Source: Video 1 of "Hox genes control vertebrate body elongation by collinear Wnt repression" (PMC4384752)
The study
The authors ask how the lengthening of the chicken embryo's body axis relates to the production of somites (the paired blocks of tissue laid down along the axis), and test what posterior Hox genes do in the precursors of the paraxial mesoderm, the tissue that forms somites.

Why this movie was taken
It is part of the basic description of normal development, before any gene is manipulated. One embryo is cultured outside the egg and filmed from stage 5 HH (before the first somite) to 29 somites. Bright-field, no fluorescent marker; ventral view, anterior up; single panel. Frames were taken at several focal planes and fields, merged, and registered to the embryo to correct for drift, so the image strip may shift against the black border. The printed clock runs from 00:00 to 48:00, apparently hours:minutes, over 61 frames (about 48 min per frame if evenly spaced). No scale bar is given.

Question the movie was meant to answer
How do the length of the body axis and the number of somites change over this period, and at what pace does each proceed?

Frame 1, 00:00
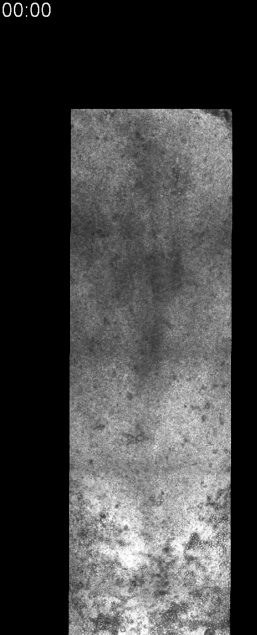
The embryo is still a nearly flat, layered disc that has not begun to segment. At stage 5 HH, epiblast cells are known to move through Hensen's node and the primitive streak. Cells from the node form the notochord, and cells entering the anterior streak behind it become presomitic mesoderm on either side of the midline. The streak regresses tailward as the axis is laid down, and the presomitic mesoderm buds off a somite pair at its anterior end about every 90 minutes, paced by a segmentation clock and by FGF and Wnt signals that are highest posteriorly.

Axis length therefore depends on how fast cells enter and spread through the posterior tissue, and somite number on the clock, so the two rates need not match. Posterior Hox genes are candidates for changing the first by controlling ingression of the precursors; this unmanipulated embryo supplies the baseline.

Here, a faint, denser midline band fits thickened axial tissue, probably head process, node and streak, though I can't place the node with confidence. No paired blocks, neural folds or heart are visible. The coarse, mottled tissue behind is probably the yolk-laden area opaca, so the axis still occupies only part of the filmed length.

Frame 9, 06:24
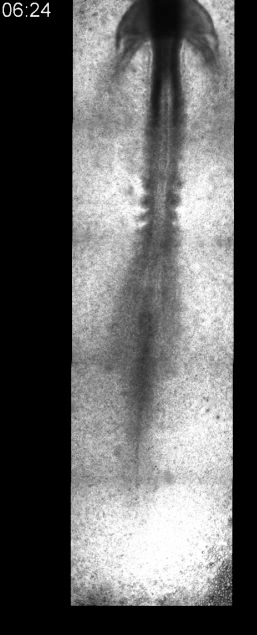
The embryo passes from gastrulation into axis building: the head folds up in front while paraxial mesoderm starts to segment and the streak retreats behind. A head fold appears first, by about 02:24, and becomes a thick crescent. Neural folds then rise and close toward the midline from about 04:00, darkening as tissue thickens in the light path. The trunk axis narrows as it lengthens, consistent with convergent extension, probably helped by neural plate bending.

The paraxial mesoderm shows a first faint cleft at 04:00, a second at 04:48 and a third by 05:36, giving three or four pairs by 06:24. The pairs therefore arrive one after another, roughly every 50 to 70 minutes, somewhat faster than the 90-minute pace I gave. In other chick embryos the first five somites also form in sequence, about every 75 minutes (PMC11025740).

Behind the somites lies a broad dense patch, present from 02:24, probably the node with mesoderm gathered around it. Its midline core then withdraws tailward, probably leaving notochord and new presomitic mesoderm in its wake, while a thinner streak persists behind. The head now reaches the field edge, so total length may be underestimated.

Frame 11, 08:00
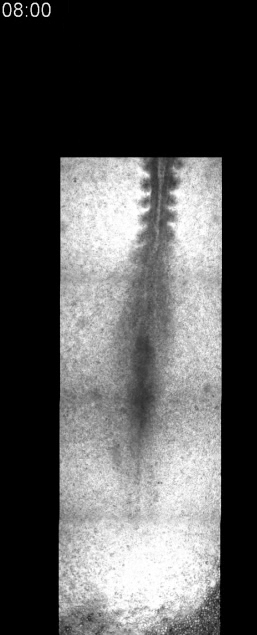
The embryo keeps segmenting while its posterior growth zone remodels. The paraxial mesoderm shows about four pairs of blocks at 07:12 and about five by 08:00, the last only starting to separate, so one or two pairs were added over these 96 minutes. That fits both the pace of the first pairs and the 90-minute clock; this interval is too short to tell them apart. The bright notches between blocks deepen, probably as the cells epithelialize and clefts open.

Behind them, the presumed node and streak rod becomes shorter, broader and denser. Its front end stays at roughly the same distance from the newest forming somite, so node retreat and mesoderm supply appear to be about keeping up with segmentation. The unsegmented mesoderm also narrows, fitting convergence toward the midline.

The neural folds draw together, first at hindbrain level and then between the somites, where the pale groove thins to a slit; contact or fusion isn't resolved. The head has left the imaged field, so total length can't be measured at 08:00.

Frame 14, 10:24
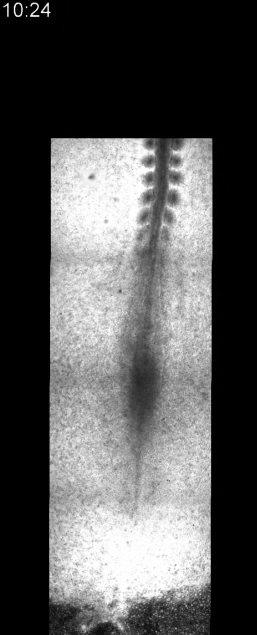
The newly cut blocks of paraxial mesoderm are maturing into separate somites as the neural folds close between them. The visible somites, still joined to neighbouring tissue at 08:00, are now rounded, with dense centres and pale borders toward the neural tissue and each other. This fits mesenchyme becoming epithelial, probably through cadherin-based adhesion and matrix filling the clefts. Behind the pair that was only starting to separate at 08:00 there is now one clear pair and another emerging at the front of the presomitic mesoderm. Two additions in 144 minutes, about 70 minutes each, suggest that segmentation is still slightly quicker than one pair per 90 minutes. About six pairs are visible, a minimum, because the front of the axis is cropped.

The pale neural groove disappears beside the somites from front to back, consistent with the folds meeting, though the notochord may overlap this view.

Behind them, the unsegmented mesoderm narrows while the presumed node–streak mass condenses into a spindle with a thinner streak trailing from it. The gap from newest somite to spindle is maintained or slightly longer, so posterior supply still appears to match segmentation.

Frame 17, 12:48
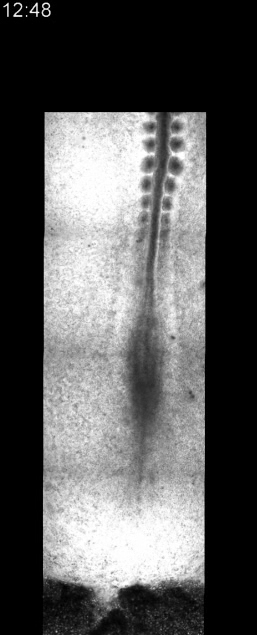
The paraxial mesoderm keeps segmenting at a clock-like pace while the axis extends behind it. Using one distinctively large somite pair as a landmark, two pairs lay behind it at 10:24 (the second still forming). By 12:48 there are four, the last again only emerging. Two additions in 144 minutes are compatible with the 90-minute clock, given that coarse sampling blurs when each pair starts. One older pair has left the field, so simple counts would miss this.

The densest part of the posterior mass also moves away from that pair, by nearly two somite lengths, so supply still roughly matches segmentation. The mass lengthens, its front edge spreading toward the somites, and the streak behind shortens, probably as the last streak tissue is drawn into the forming tail bud.

The neural tissue becomes a narrower, sharply bordered rod well behind the last somite, fitting folding and convergence spreading tailward. Younger somites look smaller and less rounded, at least partly because they are less mature.

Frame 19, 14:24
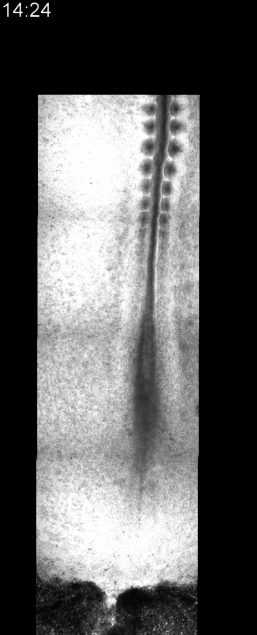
The axis lengthens faster than it segments over this interval, so its store of unsegmented mesoderm appears to grow. Behind the large landmark pair there are now five pairs, the last just emerging. One addition in 96 minutes fits the 90-minute clock. The densest part of the posterior mass has moved about two somite lengths from that landmark, leaving a gap to the newest somite roughly one somite length longer. That qualifies my "roughly matches", though the mass has no sharp centre to measure from.

The mass also narrows steadily and its front tapers into the neural rod, whose crisp border reaches farther back. Convergent extension of the neural plate and underlying axial tissue probably contributes, alongside new cells from the node–streak region; bright-field cannot separate these. The trailing streak shortens further.

The last pair to emerge is now well bounded, while older somites develop pointed, ragged lateral edges. This could be early remodelling or contact with neighbouring mesoderm.

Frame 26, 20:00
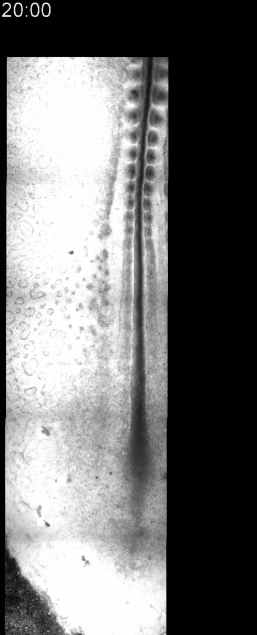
The axis again outgrows its segmentation, enlarging its reserve of unsegmented mesoderm. Behind the large landmark pair there are now eight pairs, perhaps a ninth emerging, so three or four were added in 336 minutes, as a roughly 90-minute clock predicts. The gap from newest pair to the densest posterior tissue lengthens by about two somite lengths, whereas existing somites spread only slightly. Most elongation therefore occurs behind them, probably from progenitor supply plus convergence and tissue spreading.

The posterior mass shrinks into a compact knot as its front gives way to neural rod and its streak fades, fitting consolidation into a tail bud. The presomitic mesoderm becomes two long, sharply bordered strips.

Lateral mesoderm organizes too: a dense strip appears beside the somites, with clumps and rings farther out and tailward, probably blood islands and early vessels, though coelomic vesicles are possible. The ragged somite edges noted earlier have softened, which argues against progressive breakdown of those somites.

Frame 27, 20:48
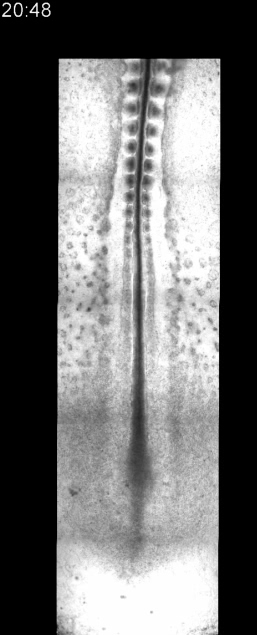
The axis keeps elongating while segmentation advances by roughly one step. Behind the large landmark pair, the ninth somite pair, only suspected at 20:00, now has clearer clefts, and a tenth may be emerging faintly. This fits the 90-minute clock, but 48 minutes is too short to measure a rate.

The densest posterior tissue moves about one somite length away from the landmark pair, while the spacing between existing somites barely changes. Elongation therefore still comes mainly from behind them, probably through progenitor supply and convergence. The reserve of unsegmented mesoderm stays about the same or lengthens slightly, so supply roughly matches consumption here. A faint midline tail still trails the knot, so streak consolidation into the tail bud looks incomplete.

The recentred field now includes both flanks: the dense lateral strip and its clumps and rings occur on both sides. This pairing supports patterned lateral mesoderm, probably with blood islands and early vessels, but the newly visible side isn't evidence of new growth.

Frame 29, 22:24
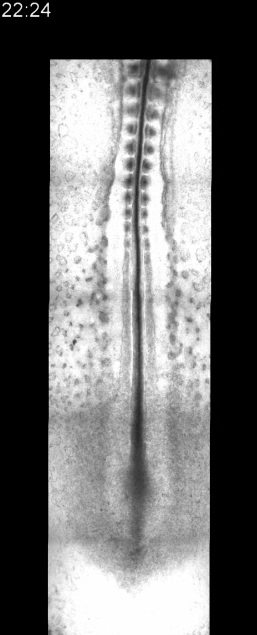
The axis lengthens faster than it segments, so its reserve of unsegmented mesoderm grows. About one further pair gains clear clefts in 96 minutes, as a 90-minute clock predicts. The tail-bud knot meanwhile moves roughly two somite lengths farther from the same recent pair, leaving about one extra somite length of unsegmented mesoderm. Spacing between older somites rises by only a few per cent, so elongation is again mostly posterior, probably from progenitor supply plus convergence. The large landmark pair has reached or left the field edge, so I compare younger pairs instead.

Patterning of lateral mesoderm also spreads tailward, with clumps now reaching closer to the knot. Beside older somites, the diffuse lateral strip sharpens into paired lines, first on one flank and then on both, possibly vessel walls or a body fold.

The oldest visible somites lose their crisp, dense centres. Sclerotome dispersal could contribute, but the stronger blurring beneath a dark anterior structure on one side suggests overlap.

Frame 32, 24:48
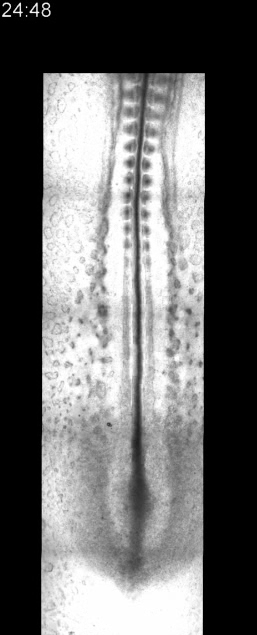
The axis now elongates and segments at nearly matched rates, so its reserve of unsegmented mesoderm stops growing. Roughly two pairs of somites gain clear clefts in 144 minutes, as a 90-minute clock allows, although older pairs leave the field and make exact tracking difficult. The tail-bud knot moves about two somite lengths from the older somites, the distance it covered in only 96 minutes before, so posterior growth has begun to slow while segmentation has not. Its gap to the newest pair stays about the same. Spacing within the somite row changes little, so growth is still mainly posterior. The streak remnant behind the knot persists.

A pale U-shaped zone around the knot becomes better defined, suggesting that posterior mesoderm is spreading or sorting from lateral tissue.

Farther forward, the flank lines and clumps join into more continuous cords, probably vessels or a body fold. Blurring now reaches somites that were crisp earlier, on both sides, even though the dark anterior structure has largely left the field. This makes sclerotome dispersal more plausible, though overlying tissue may still contribute.

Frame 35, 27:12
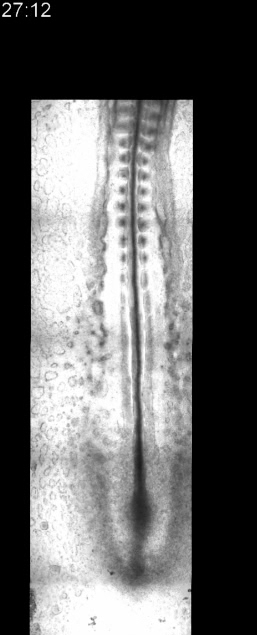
The embryo now segments at least as fast as it elongates, so its reserve of unsegmented mesoderm stops growing and may shorten slightly. Behind an enlarged somite pair near the rear of the row, one pair completes its clefts and another starts to emerge in 144 minutes, compatible with the 90-minute clock. The tail-bud knot moves only about one somite length from that pair, roughly half the previous interval's advance. Somite spacing hardly changes, so the slowdown lies behind the row, perhaps through reduced progenitor entry or weaker tissue spreading; the movie cannot separate these.

The presomitic strips separate more sharply from the neural tube farther tailward, probably as matrix-filled spaces open. The dense tissue around the pale U draws inward slightly, suggesting lateral mesoderm condensing or early body folding.

Blurring reaches about one more somite, most strongly where a widening flank sheet abuts the row. This strengthens the case for folds overlapping the somites, though sclerotome dispersal may still contribute.

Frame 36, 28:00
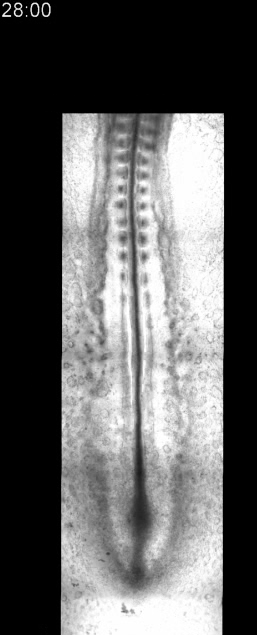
The newest segment is consolidating, while the axis lengthens at roughly the pace of segmentation. The elongated pair emerging behind the row at 27:12 becomes more compact, especially on one flank, with another possibly only hinted behind it. Mesenchymal cells are probably still epithelializing; this is less than one clear 90-minute cycle, as expected in 48 minutes. The tail-bud knot advances about half a somite length while somite spacing stays nearly constant, so growth remains posterior and the presomitic reserve is nearly unchanged.

The enlarged pair I used at 27:12 is a poor landmark: matched to the flank folds, that pair now looks paler and blurrier, and the pair behind it looks largest. Maturation, sclerotome dispersal or overlapping flank tissue could each contribute.

Denser tissue around the pale U draws slightly inward and meets more distinctly behind the knot, probably as lateral mesoderm converges. The persistent midline remnant shows that streak consolidation is still incomplete.

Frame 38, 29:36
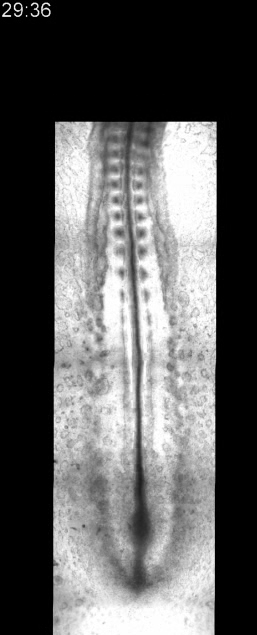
The embryo now segments slightly faster than it elongates, so its reserve of unsegmented mesoderm shortens a little. The pair that had consolidated by 28:00 becomes broader and rounder, and the pair only hinted behind it condenses into distinct blocks, with another faint thickening following. That is about one cycle in 96 minutes, as a 90-minute clock predicts. Measured from the same pair, the tail-bud knot retreats by nearly one somite length, but the newest pairs are spaced more widely than the older ones, so each cycle uses up more mesoderm than this adds. Spacing along the existing row rises by about one per cent at most, so posterior growth still dominates but no longer fully replaces the mesoderm used. Slower progenitor entry or weaker convergence could explain this; bright-field cannot tell which.

The streak remnant behind the knot darkens but hardly shortens, so tail-bud consolidation remains incomplete.

The pair I called paler at 28:00 regains its crisp centre by 28:48. Its paling was therefore probably a focus or overlap effect, not lasting sclerotome dispersal.

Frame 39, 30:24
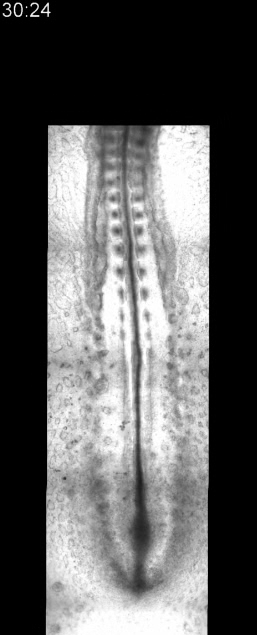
The embryo keeps segmenting while its axis lengthens slowly, so its reserve of unsegmented mesoderm shortens again. The faint thickening behind the newest pair at 29:36 becomes a small, separate block on both sides, with a weaker, uneven condensation following. This is part of a 90-minute cycle, with cells probably compacting and epithelializing. The existing pairs hold their spacing and the tail-bud knot moves away from them by a little under half a somite length, much as in the preceding steps. The slower posterior growth since about 24:48 therefore continues, though 48 minutes cannot set a rate, and the streak remnant is essentially unchanged.

Farther forward, one or two more somites lose their crisp centres as the flank sheets lie slightly closer to the neural tube on both sides. Body folds or foregut tissue drawing over the ventral surface probably contribute. Sclerotome dispersal remains possible, but focus could also blur them, so this needs to persist.

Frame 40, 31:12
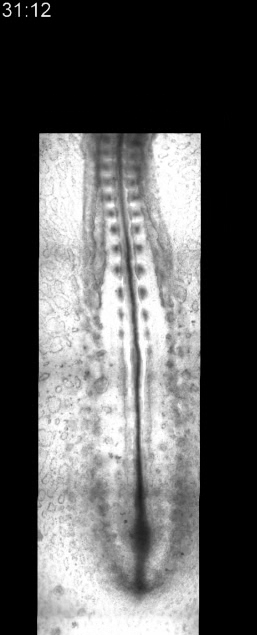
The embryo now lengthens at about the pace it segments, so its presomitic reserve holds nearly steady. The small block that separated at 30:24 becomes denser and better bounded, and the uneven condensation behind it firms up, more clearly on one side. That is roughly half of a 90-minute cycle, probably as cells compact and epithelialize. The existing pairs keep their spacing while the tail-bud knot moves about a quarter of a somite length away, somewhat less than in the step before. The caudal end of the streak remnant retreats less than the knot, so the remnant seems slightly shorter, fitting slow incorporation into the tail bud, though the knot's edges are diffuse.

Farther forward, the blurring noted at 30:24 persists and reaches about one more pair, as the flank tissue again lies slightly closer to the neural tube. This favours advancing body folds or foregut tissue covering the ventral surface, although sclerotome dispersal or focus could still contribute.

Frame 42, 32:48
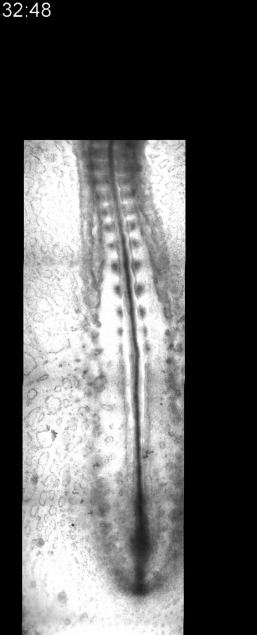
The embryo completes roughly one more segment while its axis lengthens at about the same pace, so the presomitic reserve stays nearly constant or shortens very slightly. The uneven condensation behind the newest pair at 31:12 becomes a distinct block on both flanks. Behind it a further pair condenses, this time ahead on the flank that had lagged in the previous pair, and still faint on the other. That fits a 90-minute clock, with cells probably compacting and epithelializing slightly out of step between sides. Because the leading side has switched from one pair to the next, a steady left–right delay is unlikely, and focus could exaggerate the difference.

Measured from the same recent pair, the tail-bud knot moves back about half a somite length, spread over both halves of the interval, while somite spacing rises by about one per cent. Elongation is therefore still posterior, at the reduced pace seen since about 24:48. The caudal end of the streak remnant retreats much less than the knot, so the remnant shortens again, supporting its gradual incorporation into the tail bud.

Farther forward, blurring covers about one more pair, most clearly on one side, probably as body folds or foregut tissue advance tailward.

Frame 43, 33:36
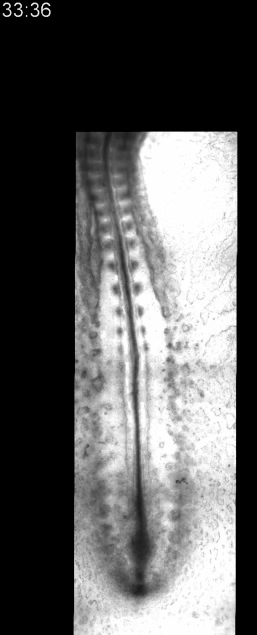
The axis changes little here: the newest pair firms up while the length behind it hardly increases. The smaller block that formed unevenly by 32:48 is now slightly easier to make out on its lagging flank, at about the level of its partner. That fits its cells still compacting and epithelializing, and supports a small lag between sides rather than failed segmentation. No further pair separates clearly, as expected for about half a 90-minute cycle.

The existing pairs keep their spacing, and the tail-bud knot moves back by only about a sixth of a somite length, less than in the preceding steps. One such interval does not establish a further slowdown. The streak remnant is essentially unchanged.

Farther forward, the flank margin lies slightly closer to the neural tube on the fully imaged side, consistent with continuing body folding. The blurring does not clearly cover another pair, so its tailward advance is not steady. The blank zone beside this flank is probably overexposure, not loss of vessels.

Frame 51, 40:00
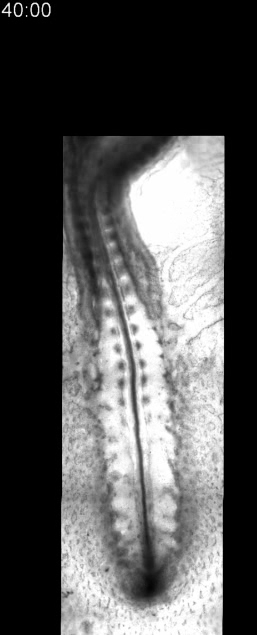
The embryo consolidates its tail bud while segmentation outpaces elongation, so its presomitic reserve shortens. Three new pairs become distinct on both flanks over 384 minutes and a fourth begins to condense. That is about 110 to 130 minutes per pair, so segmentation also seems slightly slower than the 90-minute clock, though the newest boundaries are faint. The gap from newest pair to knot shrinks by about one somite length or slightly more.

The knot and streak remnant remain distinguishable until about 37:36, then become one compact mass by 40:00. This supports incorporation of the remaining streak into the tail bud, at a faster pace than its earlier slow shortening. Flanking tissue draws inward around it, probably through convergence and early body folding.

Farther forward, dark tissue progressively bends to one side, most strongly after 36:48, fitting body flexure with turning, although heart tissue may contribute. Flank tissue obscures several more somites, strengthening the case for folding over them. Beyond one flank, branching pale channels sharpen, probably as vitelline vessels assemble; flow is not resolved.

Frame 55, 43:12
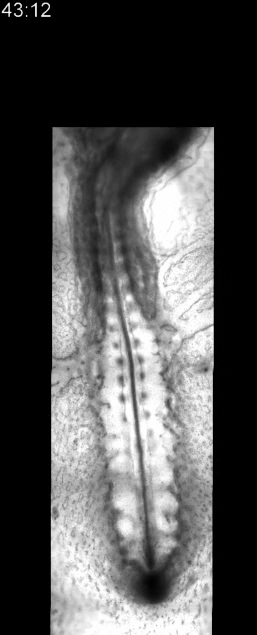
The embryo rounds up its tail bud while segmentation again runs slightly ahead of elongation. The bud condenses from a diffuse cap into a compact, nearly spherical mass. By 42:24 its front border is a crisp chevron where the neural rod enters, probably reflecting cell compaction and the start of tail folding. The pair just condensing at 40:00 becomes distinct, and the next appears on one flank first. That is fewer than the two pairs a 90-minute clock would cut in 192 minutes, so segmentation still seems slower than that, although the newest boundaries are faint. The gap from newest pair to bud shrinks by up to about one somite length, so the presomitic reserve keeps being used faster than it is replaced.

Farther forward, the flank sheets obscure another pale cleft or two, fitting continued body folding. From about 41:36 a thin, wavy membrane separates from the concave side of the bent body, perhaps amnion or a body-fold edge. The bend itself becomes rounder rather than clearly stronger. Branching pale channels are now visible beyond both flanks, supporting paired vitelline vessels, though the recentred field partly accounts for the second side.

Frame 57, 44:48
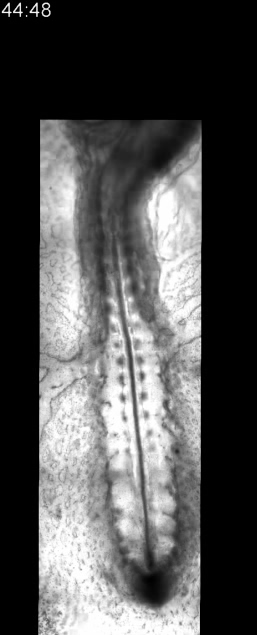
The embryo keeps cutting somites while its axis barely lengthens, so the presomitic reserve shortens by roughly one somite length. The dense somite centres beside the neural rod hold their spacing, and one more pair, partly visible on one flank at 43:12, becomes distinct there by 44:48 and stays fainter on the other. Faint centres of a further pair follow on both flanks. That is about one cycle of the 90-minute clock, with cells probably still compacting and slightly out of step between sides. Meanwhile the tail bud moves back by only about a tenth of a somite length, suggesting that progenitor supply or tissue spreading no longer replaces the mesoderm used. The pale lobes ahead of the bud are wider than the somite spacing, so they are probably fluid-filled pockets rather than segments.

Farther forward, the flank sheets draw slightly closer to the neural rod, narrowing the pale gaps, and the rod's clear front end recedes under dark tissue, fitting continued body folding. The wavy membrane separates farther from the bent body, more consistent with an expanding amniotic fold, though bright-field cannot identify it.

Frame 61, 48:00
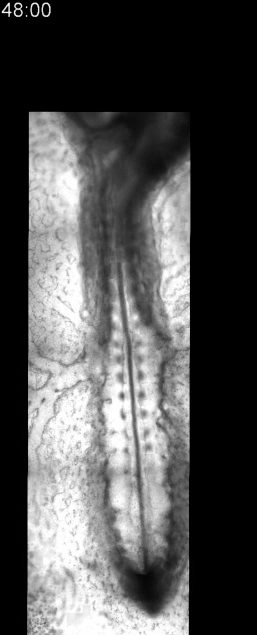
The embryo ends the film still cutting somites, with its axis barely lengthening, so its presomitic reserve shortens by up to another somite length. The faint rear pair at 44:48 becomes distinct and another is hinted behind it on one flank. That is little more than one cycle in 192 minutes, where a 90-minute clock would give two, so segmentation remains slower than in the first half of the film, although the newest boundaries are hard to see. The tail bud moves back only about a quarter of a somite length, while older spacing holds. Reduced progenitor entry or tissue spreading could explain this; bright-field cannot separate them. The bud also becomes more pointed as denser tissue draws around it, probably through tail and body folding.

Farther forward, the neural rod's clear front end recedes by one or two somite lengths, most in the last step, and flank tissue advances less, fitting continued folding. The wavy membrane now lies closer to the body, so my reading of steady amniotic expansion at 44:48 is weakened.

Over the whole movie, segmentation runs at a fairly even pace and slows moderately in the last third, whereas elongation first outpaces it and then falls to a small fraction of its early speed. Following pairs from the first cleft onward gives about 28 complete pairs and a 29th beginning, in line with the stated 29.

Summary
The chick embryo builds its axis from a posterior growth zone. Node and streak are known to supply precursors, while a segmentation clock cuts presomitic mesoderm into somites at its front. From a flat disc at 00:00, the embryo raised a head fold by about 02:24 and showed three or four somite pairs by 06:24. Neural folds drew together behind the head, and the node–streak mass narrowed into a knot by 20:00. Until about 22:24 this posterior tissue moved away faster than somites were added, lengthening the presomitic reserve. Existing somites kept nearly constant spacing, so growth was mainly behind them, probably through progenitor supply and convergence. Elongation then slowed; the reserve stopped growing around 24:48 and later shortened. By 40:00 knot and streak remnant formed one compact tail bud, while the body bent anteriorly, flank tissue covered older somites and vessel-like channels sharpened laterally. At 48:00 somites were still forming and the axis barely lengthened.

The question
The movie largely answers this. Segmentation changes pace only moderately: about 75 minutes per pair up to 12:48, about 90 minutes until 30:24, then roughly 110–130 minutes. Elongation changes far more. Posterior tissue leaves the existing somites at about 0.8–1 somite length per 48 minutes up to 22:24, about a third to 0.4 of a length around 25:36–30:24, and little more than a tenth after 33:36. Elongation therefore outruns segmentation from 12:48 to 22:24, nearly matches it around 24:48, then falls behind. The gap from newest somite to posterior knot or bud shows this: long at 14:24, longest at about 22:24–27:12, somewhat shorter at 32:48 and little more than half its 27:12 length by 48:00. In other chick embryos the presomitic mesoderm likewise lengthens until about stage 14 HH and then shortens (PMC2836991). Counting the first cleft as the one behind somite 1 and following pairs from frame to frame gives about 28 complete pairs with a 29th beginning at 48:00, in line with the stated 29. Absolute length cannot be measured, because the anterior body leaves the field or is covered, and no scale is given.

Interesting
1. Elongation slows between about 22:24 and 27:12, at roughly 15–18 somites and well before knot and streak remnant merge (between 37:36 and 40:00). Tail-bud consolidation may therefore not start the slowdown. The order is fairly certain, the cause unknown. Labelling epiblast progenitors by electroporation and counting their entry into mesoderm through both periods would test whether supply falls first.

2. The newest pairs often mature unevenly, and the leading flank switches: it changes from the pair forming at 31:12 to the next at 32:48, and again between the late pairs. Somite epithelialization could lag at random between sides while segmentation remains paired; a fixed left–right clock delay would keep favouring one side. Confidence is low to moderate, since focus and tilt could mimic it. Confocal imaging of N-cadherin and a left–right clock reporter in several embryos would separate a maturation lag from a clock offset.

3. The pace of segmentation itself drifts. The first somites come one after another slightly faster than every 90 minutes, as reported for the first five chick somites (about 75 minutes, PMC11025740), and later pairs take longer. The late slowing is moderately certain, because new boundaries are faint, and it may reflect culture: in other chick embryos the rate stays constant until the last stages of somitogenesis (PMC2836991). Live imaging of a clock reporter in embryos freshly explanted at 22 somites and in long-cultured ones would distinguish a slower clock from a culture effect.

